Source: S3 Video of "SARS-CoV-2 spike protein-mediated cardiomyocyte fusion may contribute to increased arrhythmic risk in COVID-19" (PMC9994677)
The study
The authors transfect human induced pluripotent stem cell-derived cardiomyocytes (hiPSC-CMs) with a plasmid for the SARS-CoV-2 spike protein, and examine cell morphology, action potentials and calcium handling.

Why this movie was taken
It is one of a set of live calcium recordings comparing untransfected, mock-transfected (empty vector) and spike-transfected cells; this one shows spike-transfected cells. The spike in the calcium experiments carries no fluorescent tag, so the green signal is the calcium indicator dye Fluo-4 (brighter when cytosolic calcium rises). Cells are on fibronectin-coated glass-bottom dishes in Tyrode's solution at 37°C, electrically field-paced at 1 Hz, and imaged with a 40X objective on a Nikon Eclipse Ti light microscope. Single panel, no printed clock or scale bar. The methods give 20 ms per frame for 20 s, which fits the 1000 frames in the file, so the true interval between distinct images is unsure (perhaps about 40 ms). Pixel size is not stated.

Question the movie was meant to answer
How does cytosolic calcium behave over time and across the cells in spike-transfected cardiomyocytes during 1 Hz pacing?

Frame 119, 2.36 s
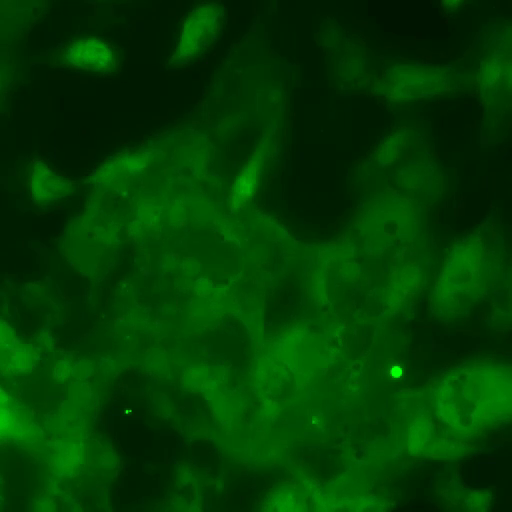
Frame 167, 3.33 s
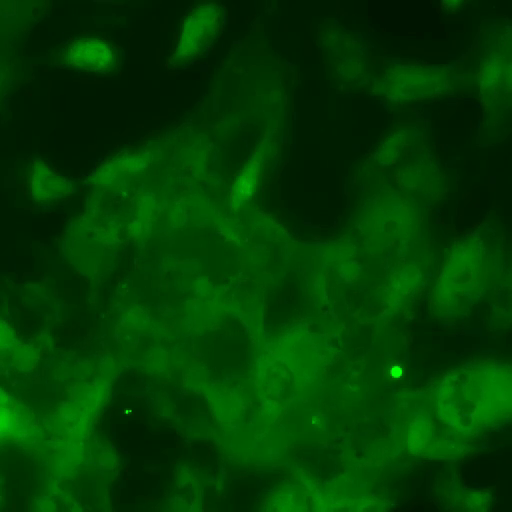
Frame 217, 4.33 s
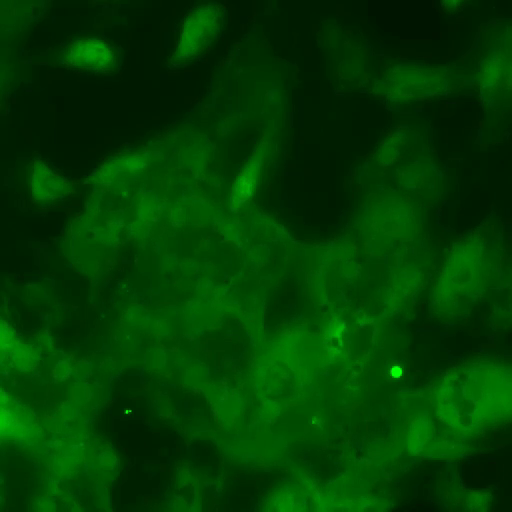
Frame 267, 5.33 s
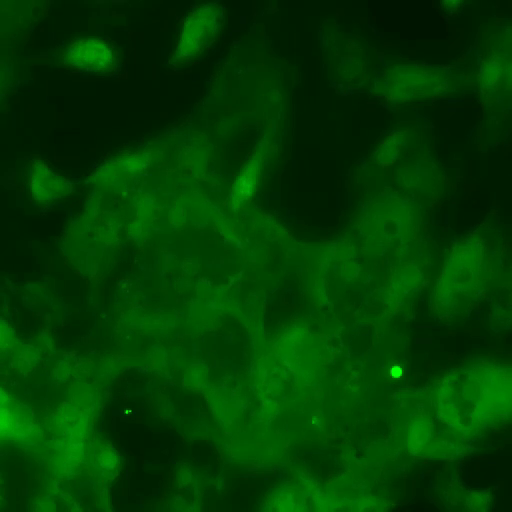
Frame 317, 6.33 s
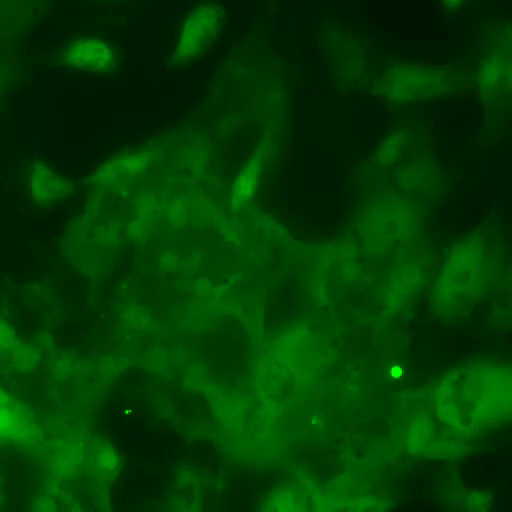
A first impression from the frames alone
A small structure fires on whole-number multiples of the pacing period, at variable 2- and 3-beat gaps, with shifting start sites. Seen: flares follow beats 2, 4, 7, 9, 11, 14, 17, 19 and 20, and the kymograph shows them as isolated blobs between plain beats. Gaps are 2, 3, 2, 2, 3, 3, 2 and 1 beats, so this is neither alternans nor random firing. Signal starts high on some beats (4) and in the lower limb on others (7, 14). Longer rest does not give a larger flare. Known: ryanodine receptor clusters and stores need time to recover after release. Inference: several weakly coupled release sites with a recovery time near 2 beats, each gated by the next stimulus. The last pair (lower limb after beat 19, upper part after beat 20) suggests that recovery belongs to each site.

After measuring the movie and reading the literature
Calcium patch in heart cells skips paced beats
In one small patch of one recording of spike-expressing heart cells paced once a second, slow local bursts of calcium appear only on some beats and from changing starting points, and none of seven large bursts was followed by another large one on the next beat.

No drug, pacing-rate or voltage test can be run on this file, so the cause is inferred. The claim covers one patch in one movie.

The flares are real. In a sheet beating exactly once a second, an oval patch brightens strongly on some beats and hardly on others. The reader's nine beats are the nine largest of twenty. The patch moves less than 0.35 px and none of its pixels saturate, so contraction, focus and clipping do not explain it.

Direction is clear in three of nine flares: beat 4 runs down, beats 7 and 14 run up. In three more only part of the patch fires; the other three are ambiguous. Spread takes 80-200 ms across 33 pixels, slow for an action potential in a small cell and compatible with a calcium wave, though pixel size is unknown. All six flares detected at the main site begin within 0.2 s of the stimulus.

Large release is followed by silence. Of 25 large site events, coming from seven flares, none showed a sizeable rise on the next beat, where about ten were expected (p=0.0014); 12 of 25 had recovered two beats later. A falling baseline exaggerates this, but even uncorrected next-beat peaks never reached the large threshold.

Several measurements go against the first reader. Flare size is graded, so the beat list depends on a threshold. Whole-number gaps follow automatically once flares start near stimuli. Small releases occur in diastole and on consecutive beats. Independent recovery of each region rests on 2 of 19 beat pairs, and in one of these the supposedly resting lower part fired again. Longer rest does not enlarge a flare; a larger flare may bring a longer wait (rho 0.73, p=0.047, eight intervals, post hoc).

Generality is limited. Other patches in this field vary from beat to beat but do respond on the beat after a large event. S4 has one partly similar patch (8 of 12 events near the stimulus); S5 is mostly not stimulus-locked (5 of 14). Neither control shows an irregular patch, but mock S2 has a region of strict large-small alternation, so beat-skipping is not evidence of a spike effect.

The paper labels S3 as high levels of calcium sparks and scores percent area; Fig 4 and Fig 5 do not analyse this timing. Release-unit theory already predicts alternation, period three and irregular sequences, and atrial subcellular regions can alternate out of phase. What remains is an imaged new case of a known kind.

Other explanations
1. Capture failure or conduction block of a separate small cell, about 15%. For: discrete boundary, integer gaps. Against: direction changes among 3 clear flares, partial territories in 3 more, spread over 80-200 ms; an action potential should fill a cell this small almost at once (established knowledge). No voltage record, so not excluded. 
2. Free-running sparks or waves that happen to fall on beats, about 10%. For: diastolic releases here; S5 132,375 starts at many phases (9 of 14 outside 0.2 s). Against: 6 of 6 main-site flares within 0.20 s (about 0.2^6 if phase were uniform; window chosen after looking). 
3. Ordinary whole-cell calcium alternans, about 5%. For: negative lag-1; mock S2 region at 2:1. Against: 3-beat gaps, no lag-2 correlation. 
4. Focus, contraction or display artefact, <3%: motion <=0.35 px, no saturation. 
5. A stressed, calcium-overloaded or vacuolated cell in or under the sheet, unrelated to spike: compatible with the best explanation, not excluded. 
6. IP3-receptor or perinuclear release: untested.

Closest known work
NEAREST: PMC5071909 (opened): theory of random, recruiting and refractory release units; predicts alternans, period-3 and irregular sequences under constant pacing. Same logic; it is a model, not an imaged patch. 
PMC9855423 (opened): atrial myocytes, states that subcellular regions can alternate out of phase and that larger release prolongs refractoriness. Same: local release failing after a large one; differs: strict alternation at faster pacing. 
PMC3563653 (opened): receptor recovery against store load, with an irregular regime; model. 
PMC3567046 (opened): hiPSC-CM sparks recur at the same site; spontaneous, no beat-skipping. 
PMC10205181 (opened): recurring spark sites, saltatory recruitment; nanoscale, spontaneous. 
PMC8063103 (abstract only): failing calcium propagation in atrial cells. 
PMC9994677: source. 
LEFT AS NEW: only the imaged case, one patch in a spike-expressing hiPSC-CM sheet skipping irregularly by 2 and 3 beats at 1 Hz with changing start site.

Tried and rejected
Strict integer clock near 2 beats: rejected (graded sizes, 12/25 recovery at 2 beats, diastolic releases). Larger flare after longer rest: no effect by site (rho 0.04) or event (0.30, p=0.47). By-site correlation of gap with previous size (0.36, p=0.018) is not used: sites are not independent. Independent site recovery: weak, 2 of 19 pairs, one of them contradicted. Lag-7 correlation 0.52 (p=0.014): one of five lags in 20 beats, not pursued. Motion, focus, saturation: rejected. First-pixel onset test: unreliable for beats 11, 19 and 20, where the first excess lay in neighbouring paced cytoplasm near (325,364). Event labels in a check are partly one beat off and were replaced by checks. Spike-specificity: not established (mock S2 has a 2:1 region). Generality: not established (next-beat refiring in other patches; S5 mostly not phase-locked).

